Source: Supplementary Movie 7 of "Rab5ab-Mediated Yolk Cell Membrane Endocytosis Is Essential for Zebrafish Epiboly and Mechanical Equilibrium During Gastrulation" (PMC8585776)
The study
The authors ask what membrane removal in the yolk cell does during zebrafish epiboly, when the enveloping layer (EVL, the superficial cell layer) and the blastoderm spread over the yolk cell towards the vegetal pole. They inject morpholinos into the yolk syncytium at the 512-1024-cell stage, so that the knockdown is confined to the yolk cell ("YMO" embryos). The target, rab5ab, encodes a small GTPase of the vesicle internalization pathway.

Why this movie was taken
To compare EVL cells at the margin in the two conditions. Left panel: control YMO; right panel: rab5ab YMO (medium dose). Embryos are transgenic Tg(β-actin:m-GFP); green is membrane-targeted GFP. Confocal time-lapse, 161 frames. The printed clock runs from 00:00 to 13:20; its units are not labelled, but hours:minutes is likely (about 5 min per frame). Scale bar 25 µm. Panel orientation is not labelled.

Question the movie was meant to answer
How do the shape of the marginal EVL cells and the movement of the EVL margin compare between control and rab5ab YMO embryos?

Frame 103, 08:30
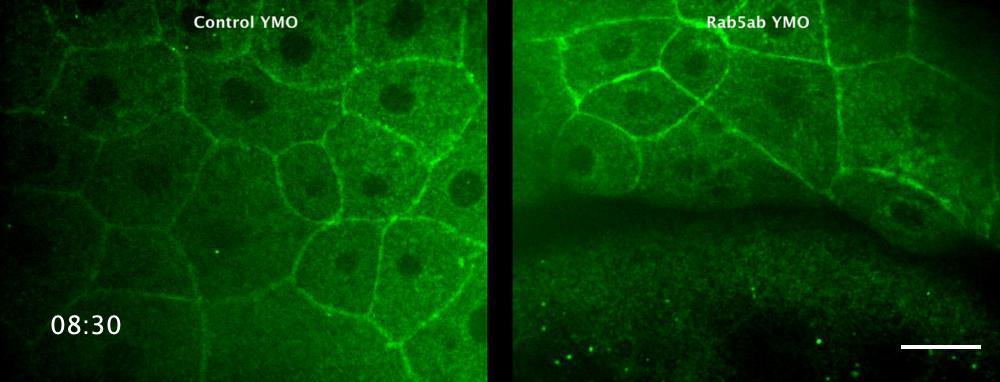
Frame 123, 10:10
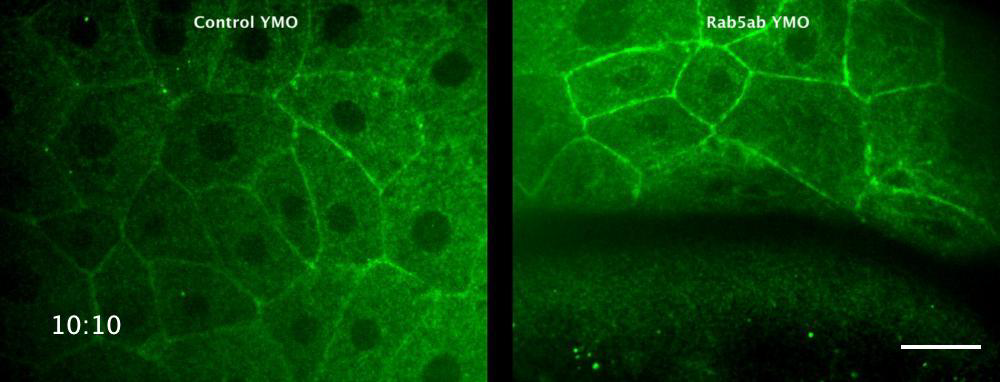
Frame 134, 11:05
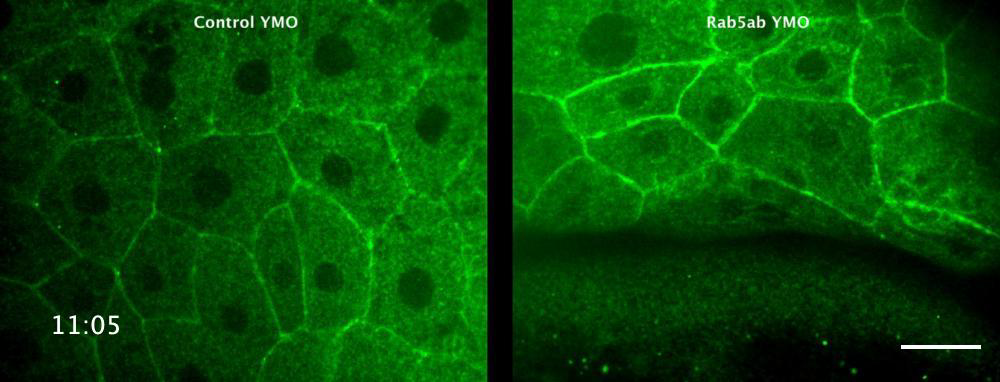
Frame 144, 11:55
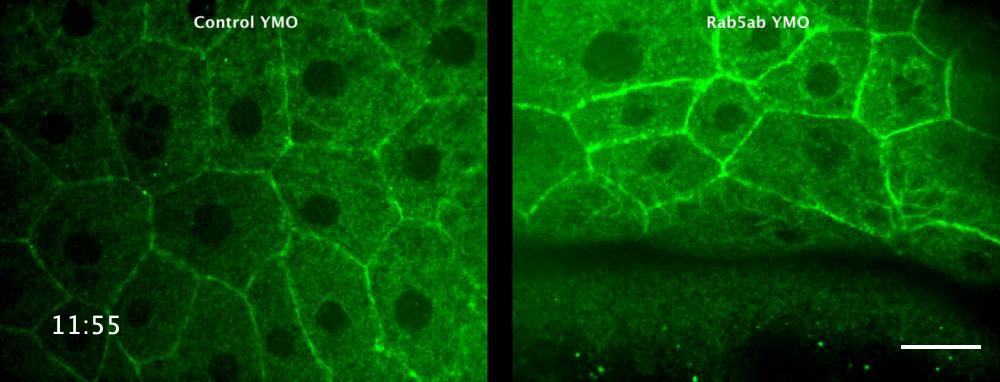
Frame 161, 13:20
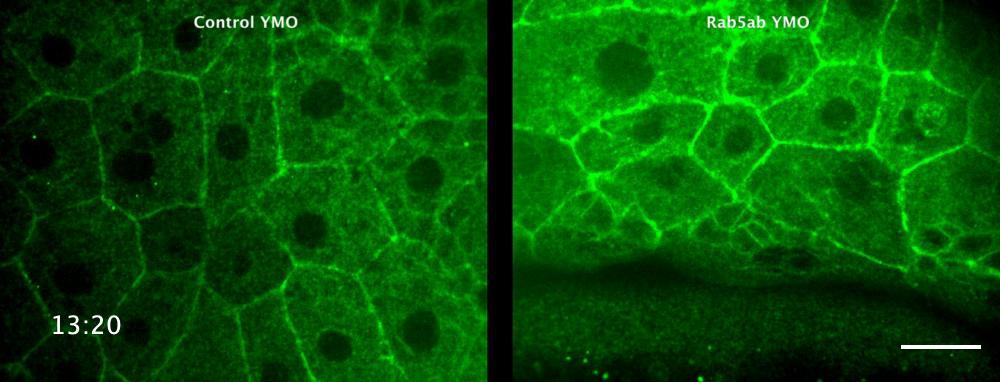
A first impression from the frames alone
Looped, GFP-poor membrane compartments build up at the stalled EVL-yolk boundary. Frames show membrane-GFP loops enclosing dark spaces. They come and go from about 10:10, return by 12:10 and are most numerous at 13:20, at several marginal sites. No comparable cluster is seen at the control margin while it is in view (to about 04:20). Known: membrane just ahead of the EVL is normally internalized, and Rab5 acts in early endosomes. Guess: membrane that is not cleared folds or balloons where the two surfaces meet. Buckled EVL edges, vacuoles inside marginal cells or deeper cells would look similar.

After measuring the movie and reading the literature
Membrane loops set back from the yolk edge
Late in one rab5ab-depleted zebrafish embryo whose advancing surface layer has stalled, small membrane loops come and go in the outermost surface cells, about 8–24 micrometres back from their edge with the yolk, and the movie cannot show whether they are cell protrusions, fluid pockets or underlying cells.

What cannot be settled comes first. The control margin leaves view near 04:20, hours before the loops appear, and no other opened movie shows a late margin with membrane label at this scale. There is one embryo, one channel and no depth series. Dependence on rab5ab, cause and identity are therefore untested.

What is seen: in the last quarter of the movie the borders of the stalled marginal EVL cells become scalloped. A faint loop lies beside the notch around frame 122, others come and go, and three clusters are plain by frames 145-161. I marked 23 loops in two frames; 20 of 23 are 5-8 µm wide, 11 have rims nearly all round and 8 are open arcs. Interiors are clearly darker than the nearby EVL in 14 of 23. Saturation does not explain them, but the panel brightens by nearly half over this period, so their onset may be exaggerated.

The first reader placed them at the EVL-yolk boundary. They are set back: 23 of 23 lie 7.6-23.5 µm from the free edge and closer to an EVL-EVL junction than to that edge. The free edge itself looks smooth. Folding of uncleared yolk membrane where the two surfaces meet is therefore not supported, although yolk membrane lying beneath cannot be excluded without depth.

Several of my own measurements went against a neat reading. The loops are no closer to junctions than random points in the same band (p=0.60 and 0.34), although many arcs visibly join junctions. Turnover is faster than in interior EVL at one of three clusters only. Neither a hole counter nor a ridge index separates them from noise or ordinary junctions, so 'build-up' rests on the eye.

The nearest known biology is in PMC2700972: marginal EVL cells are ruffled on their lateral sides and extend basal protrusions beneath neighbouring EVL cells, even where deep cells are absent. Source Fig. 3D shows fan-like actin outlines beneath marginal rab5ab cells, and some in control. Such protrusions are my first guess (about 40%), but they should not darken interiors and are reported to shorten by segmentation. Fluid pockets or inverse blebs (28%) fit the dark loops; underlying deep cells (18%) fit the lack of junction enrichment.

The retrieved text and the figures viewed do not report the loops. This is a small unreported detail of one embryo. A surface dextran soak with a z-stack, beside a stage-matched or otherwise-stalled control margin, would separate the readings.

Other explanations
1) Fluid-filled intercellular pockets or inverse blebs, about 28%. For: 14 of 23 interiors darker than nearby EVL (notch at 161: 0.44, 0.48, 0.58), rounded, changing within frames at the notch. Against: no tracer; 4 of 23 are brighter than nearby EVL, 8 of 23 rims are open, no junction enrichment.
2) Deep cells or their blebs under the EVL, about 18%. For: 5-8 um is only a little below deep-cell size (established knowledge); lack of junction enrichment suits independent underlying cells; rounded outlines also appear late under interior control EVL. Against: no visible nuclei; notch outlines re-form in one or two frames.
3) Vacuoles in ailing cells, about 7%. For: a ring-like inclusion in an upper EVL cell from about frame 133 and dark sub-compartments beside a marginal nucleus; vacuole-like spots in a control cell. Against: many arcs continue into cell borders.
4) Uncleared yolk membrane folding at the EVL-yolk boundary (first reader), about 7%. Against: 0 of 23 loops lie on the free edge; all are 7.6-23.5 um back, and the edge itself looks smooth. For: the yolk surface may lie below this zone and depth cannot be read, so it is not excluded.

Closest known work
Nearest: PMC2700972 (passages opened). Same: marginal EVL cells with ruffled lateral sides and basal protrusions under neighbours. Differs: fixed phalloidin and TEM in wild type and epcam mutants; protrusions shorten by segmentation. What is left as new: only a late live sighting in one stalled rab5ab YMO, with dark interiors not explained by that paper.
PMC9944300 (passages opened): inverse-bleb model in endothelium, lifetimes of tens of minutes; similar form, different tissue.
PMC12912265 (keyword passages only): Camsap2a and Rab5ab in yolk-cell macropinocytosis; no EVL loops in the passage returned.
PMC8034978 and PMC10656516: abstracts only.
PMC8585776: source.

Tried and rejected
Junction enrichment against random points: negative, p=0.60 and 0.34; my earlier wording that loops sit on the seams is narrowed to 'set back from the free edge, many arcs joining junctions'. Automatic hole counter: fires on control noise. Stricter version: no output. Ridge density: as high at frame 60 as late. Turnover faster than interior EVL: 1 of 3 clusters only. Late control: ill-defined rounded outlines near its right edge, far from any margin, so absence in control cannot be claimed.

